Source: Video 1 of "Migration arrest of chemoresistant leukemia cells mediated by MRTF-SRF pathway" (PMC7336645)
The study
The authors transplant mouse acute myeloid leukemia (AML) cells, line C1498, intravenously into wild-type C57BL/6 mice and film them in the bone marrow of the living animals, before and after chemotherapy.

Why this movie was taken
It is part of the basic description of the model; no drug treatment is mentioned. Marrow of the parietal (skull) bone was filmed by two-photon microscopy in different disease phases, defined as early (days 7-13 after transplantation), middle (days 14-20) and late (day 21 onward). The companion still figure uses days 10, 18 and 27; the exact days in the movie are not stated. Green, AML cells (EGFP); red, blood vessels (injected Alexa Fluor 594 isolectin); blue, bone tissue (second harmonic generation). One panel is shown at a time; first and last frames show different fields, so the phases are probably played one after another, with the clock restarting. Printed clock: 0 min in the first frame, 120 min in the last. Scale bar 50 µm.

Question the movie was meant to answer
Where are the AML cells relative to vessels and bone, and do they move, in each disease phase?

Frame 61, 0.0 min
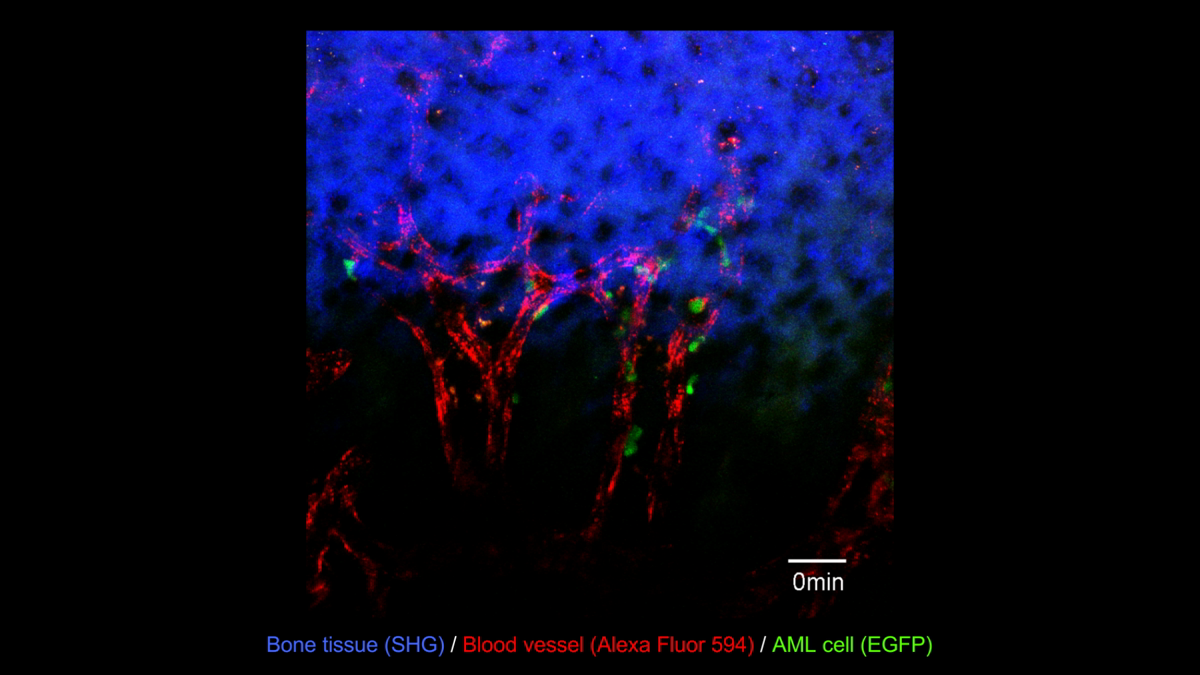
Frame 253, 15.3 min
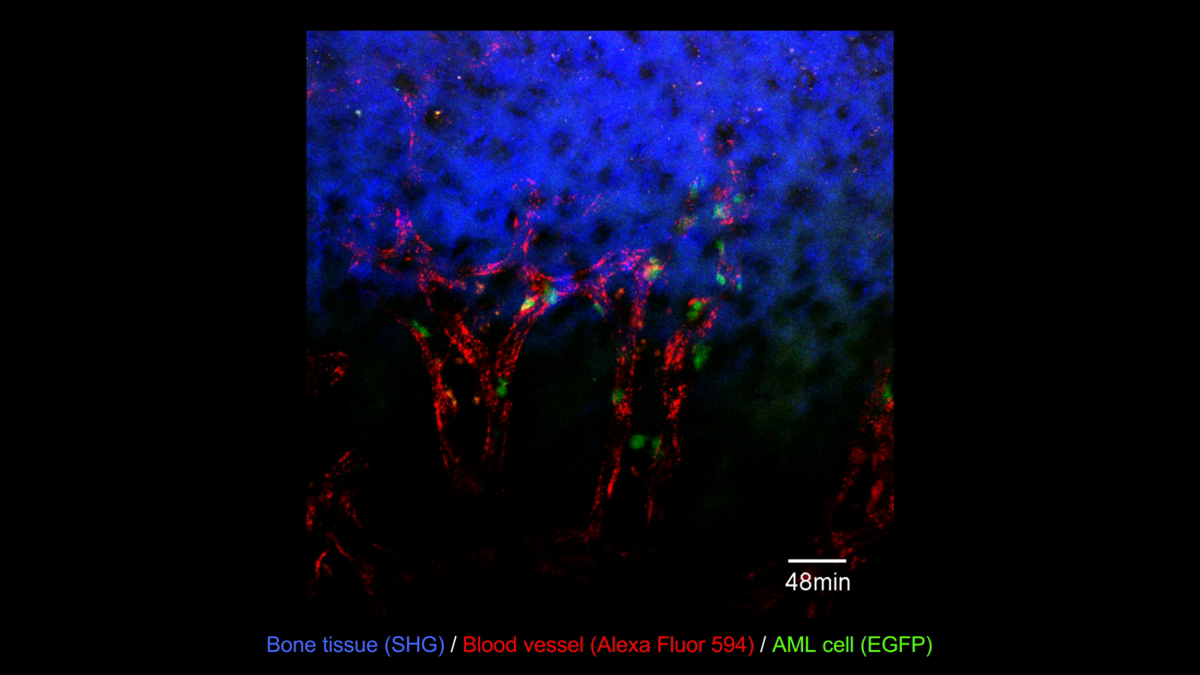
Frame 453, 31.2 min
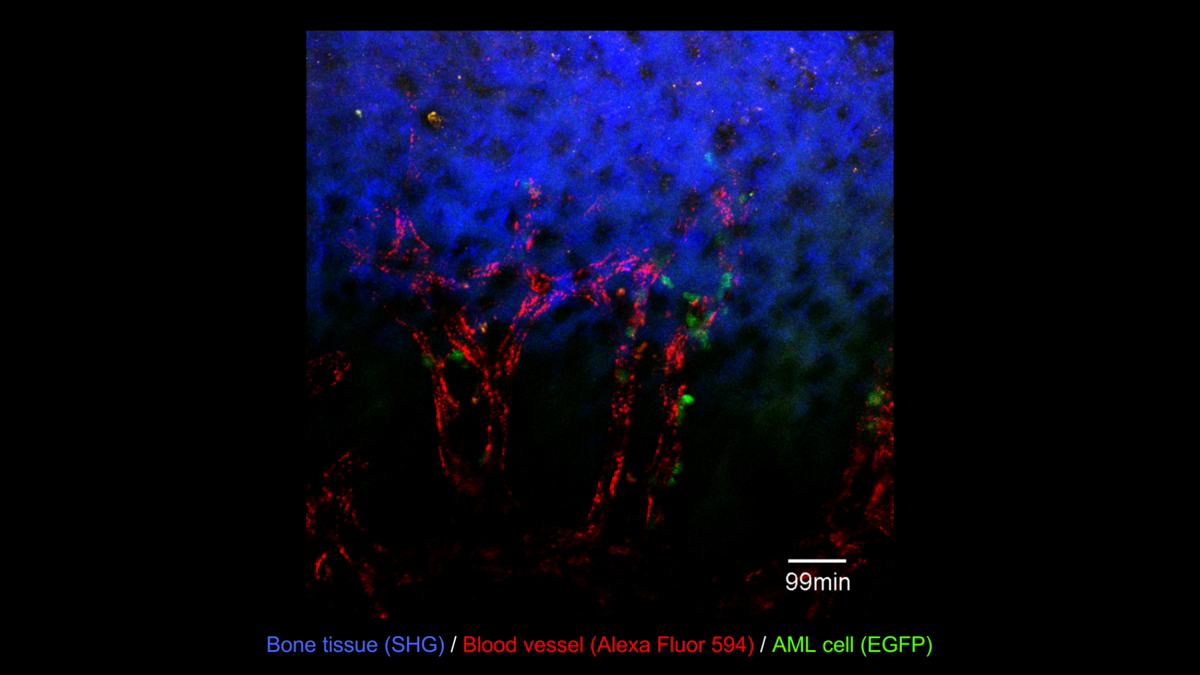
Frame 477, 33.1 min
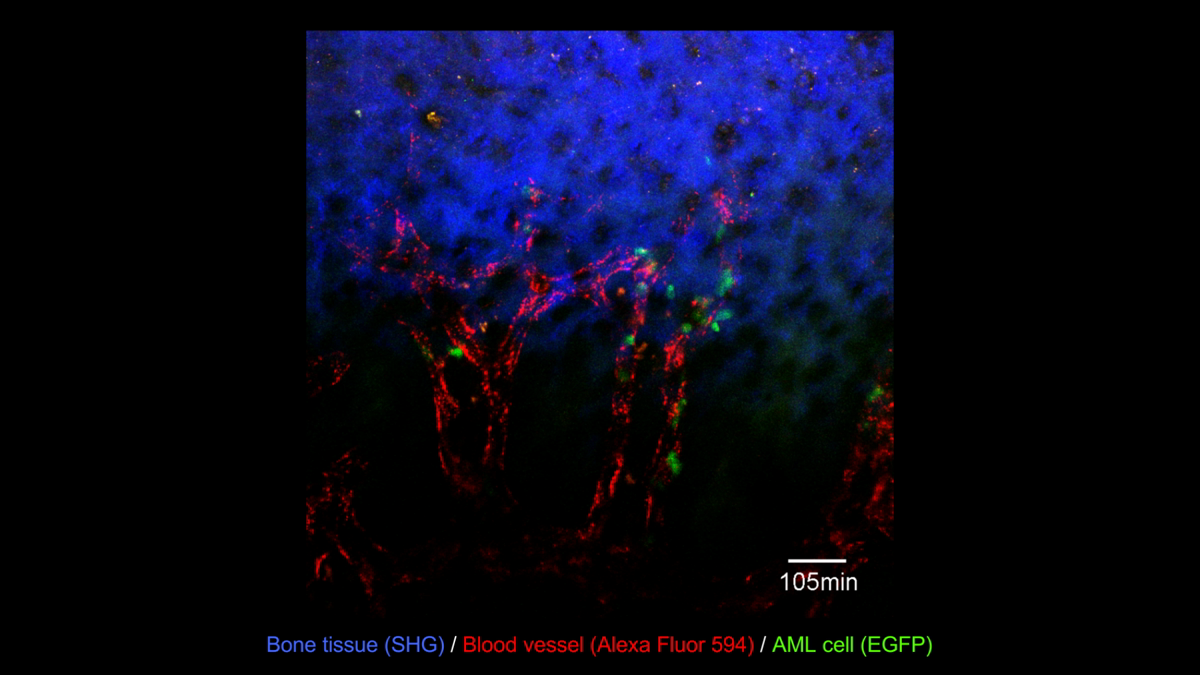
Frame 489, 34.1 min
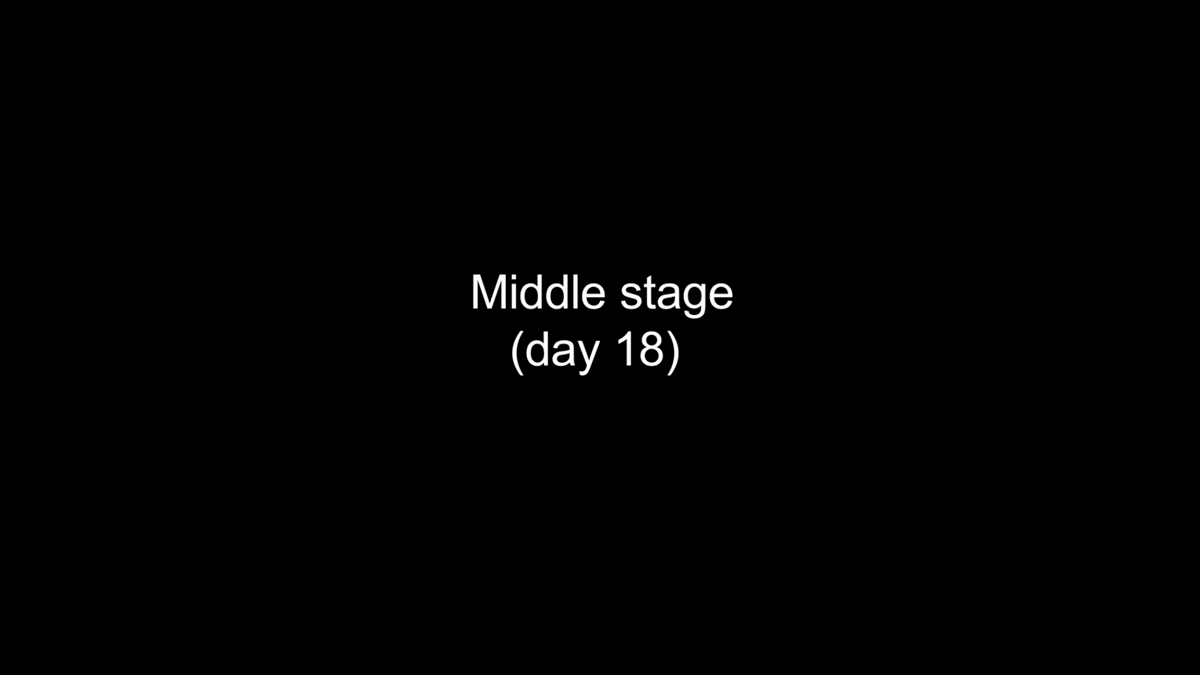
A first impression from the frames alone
A large isolectin-bright body comes into view, shifts position and vanishes within about 40 min. Seen: at 0-9 min on the printed clock a diffuse isolectin patch lies near the field edge. By 21 min it is a bright irregular body, roughly 15-20 µm across. It is dimmer and displaced by 33 min and absent by 42 min, while neighbouring vessels stay in place. The apparent displacement is a few tens of µm. Established: this type of lectin also labels mouse macrophages and related myeloid cells. Inference: this may be a host myeloid cell that carries lectin and patrols the early marrow, an actor the movie was not designed to follow. A small vessel leak, a platelet or lectin clump, or a cell crossing the focal plane would also fit. It goes against reading the isolectin signal purely as static endothelium.

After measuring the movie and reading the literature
A vessel-dye-bright cell wanders through leukemic marrow
In the one day-10 marrow movie, one large body that glows with the vessel dye but not with the leukemia label changes shape and moves about 150 µm back and forth beside deep vessels for 39 minutes before leaving view; it behaves like a crawling cell, perhaps one of the mouse's own immune cells, but its identity was not tested.

Untested first: no lineage marker, no z-stack, no leukemia-free control, and the still companion figure (Supplementary Fig. 1) could not be displayed. What follows is one cell in one mouse.

What is seen. At the lower edge of the day-10 field, far from bone, a body bright in the vessel-stain channel is present at 14 of 14 time points from 0 to 39 min and at none of the next four. It sits still for 3 min, crosses a dark space, skirts the image edge, meets a vessel wall at 15 min, swings away and back, stays near that wall from about 27 to 36 min, then moves down it and is gone at 42 min. Path about 147 µm, net 46 µm, mean 3.8 and peak 7.2 µm/min. Its outline changes between compact, lobed and elongated; it shows about one grey level of green. Neighbouring vessels stay put and do not flash with it; drift is below 2 px.

What it means. A leak should spread from a fixed point and a focus change should carry neighbours along; neither happens. Reversals and shape change fit a crawling cell better than a drifting clump. Three steps of about 20 µm leave some room for a swap between similar cells. That the cell is a host leukocyte is inferred: lectins can label macrophages and its speed resembles some patrolling-monocyte values. Speed alone does not settle it. It beats all 67 automatically linked leukemia tracks in this panel (maximum 3.1 µm/min; a check, rough), but the paper's own Fig. 1E reaches about 5 µm/min in untreated mice. A neutrophil or an EGFP-silent leukemia cell remains possible.

Does it repeat? Only weakly. One slower red-only body moves at day 18 (1.0 µm/min). Video 2 has three red-only bodies that come and go in two of three panels, but they are smaller and travel little. Video 3 and day 27 gave none that is clear, with weak or diffuse red. No other sequence shows comparable sustained crawling.

Source and literature. The text treats isolectin as the vessel stain, and the figures opened track green cells or render red as vessel surface. The nearest opened paper uses the same stain and follows reporter-labelled myeloid cells at marrow vessels. In nine searches I found no tracked isolectin-bearing cell in leukemic marrow, a thin test.

Verdict: the observation is real; the likely explanation is ordinary. Its use is a caution that, at least here, not every lectin-bright object is vessel.

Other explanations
1. Dye leak: needs a fixed origin and spreading; the body travels 147 µm, reverses and leaves nothing behind. About 2%.
2. Vessel piece in and out of focus, or drift: neighbours stable. About 2%.
3. Platelet, lectin or debris clump carried passively: fits red-only signal; reversals and lobe changes over 39 min fit poorly. About 5%.
4. AML cell that lost EGFP and binds lectin: the injected line was a sorted clone and no green is seen, but speed does not exclude it. About 10%.
5. Neutrophil or other non-macrophage leukocyte: fits the shape and speed equally well. About 30%.
6. Two or more similar cells seen in succession: only one body is present at each time, but the 20 µm jumps leave room. About 10%.
7. Broadly autofluorescent cell: should show in green; excess about 1 grey level. About 3%.
Rivals 5 and 6 overlap with the main reading, so figures do not sum to 100.

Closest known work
Nearest: PMC12625855 (opened, passages), by intravital imaging of bone marrow with isolectin Alexa 594 and LysM-EGFP monocytoid cells. Same: this stain, host myeloid cells moving at marrow vessels. Differs: cells seen by reporter, red read as vessel wall, no leukemia. What is left as new: one red-only motile body seen through the vessel stain itself, in a leukemic mouse.
PMC8485030 (opened, passages): patrolling monocytes crawl on endothelium, some at similar speed. Differs: other organs, reporter-labelled cells.
PMC8584019 (opened, passages): lectins used as vessel stains; says lectins can label macrophages; its own co-labelling was tomato lectin on microglia in ischemic brain, not IB4 in marrow.
PMC6443987 (opened, passages): CX3CR1+ osteoclast precursors in calvarial marrow, vessels by dextran.
PMC6446728 (opened, passages): intravital AML cell speed in marrow; no lectin-bearing host cell in the passages read.
PMC8884913 (not opened, abstract start only): marrow macrophages engulf dying AML cells.

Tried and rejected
Drift or focus change (drift at most about 1.9 px, neighbours stable). Dye leak (no fixed source). Splice or repeated frames (regular frame changes, clock advances 3 min each). Green bleed-through (about 1 grey level). Single-threshold segmentation failed at 3, 9 and 12 min; the track uses the per-blob list and whole-field residual detector. Video 1 day-18 detections at the left were flickering vessel among AML cells. One Video 2 day-21 candidate was vessel texture on bone. The 2 measured stationary day-18 bodies (position SD under 0.5 µm) look orange, i.e. have green too, so I no longer use them as examples of lectin-laden cells.

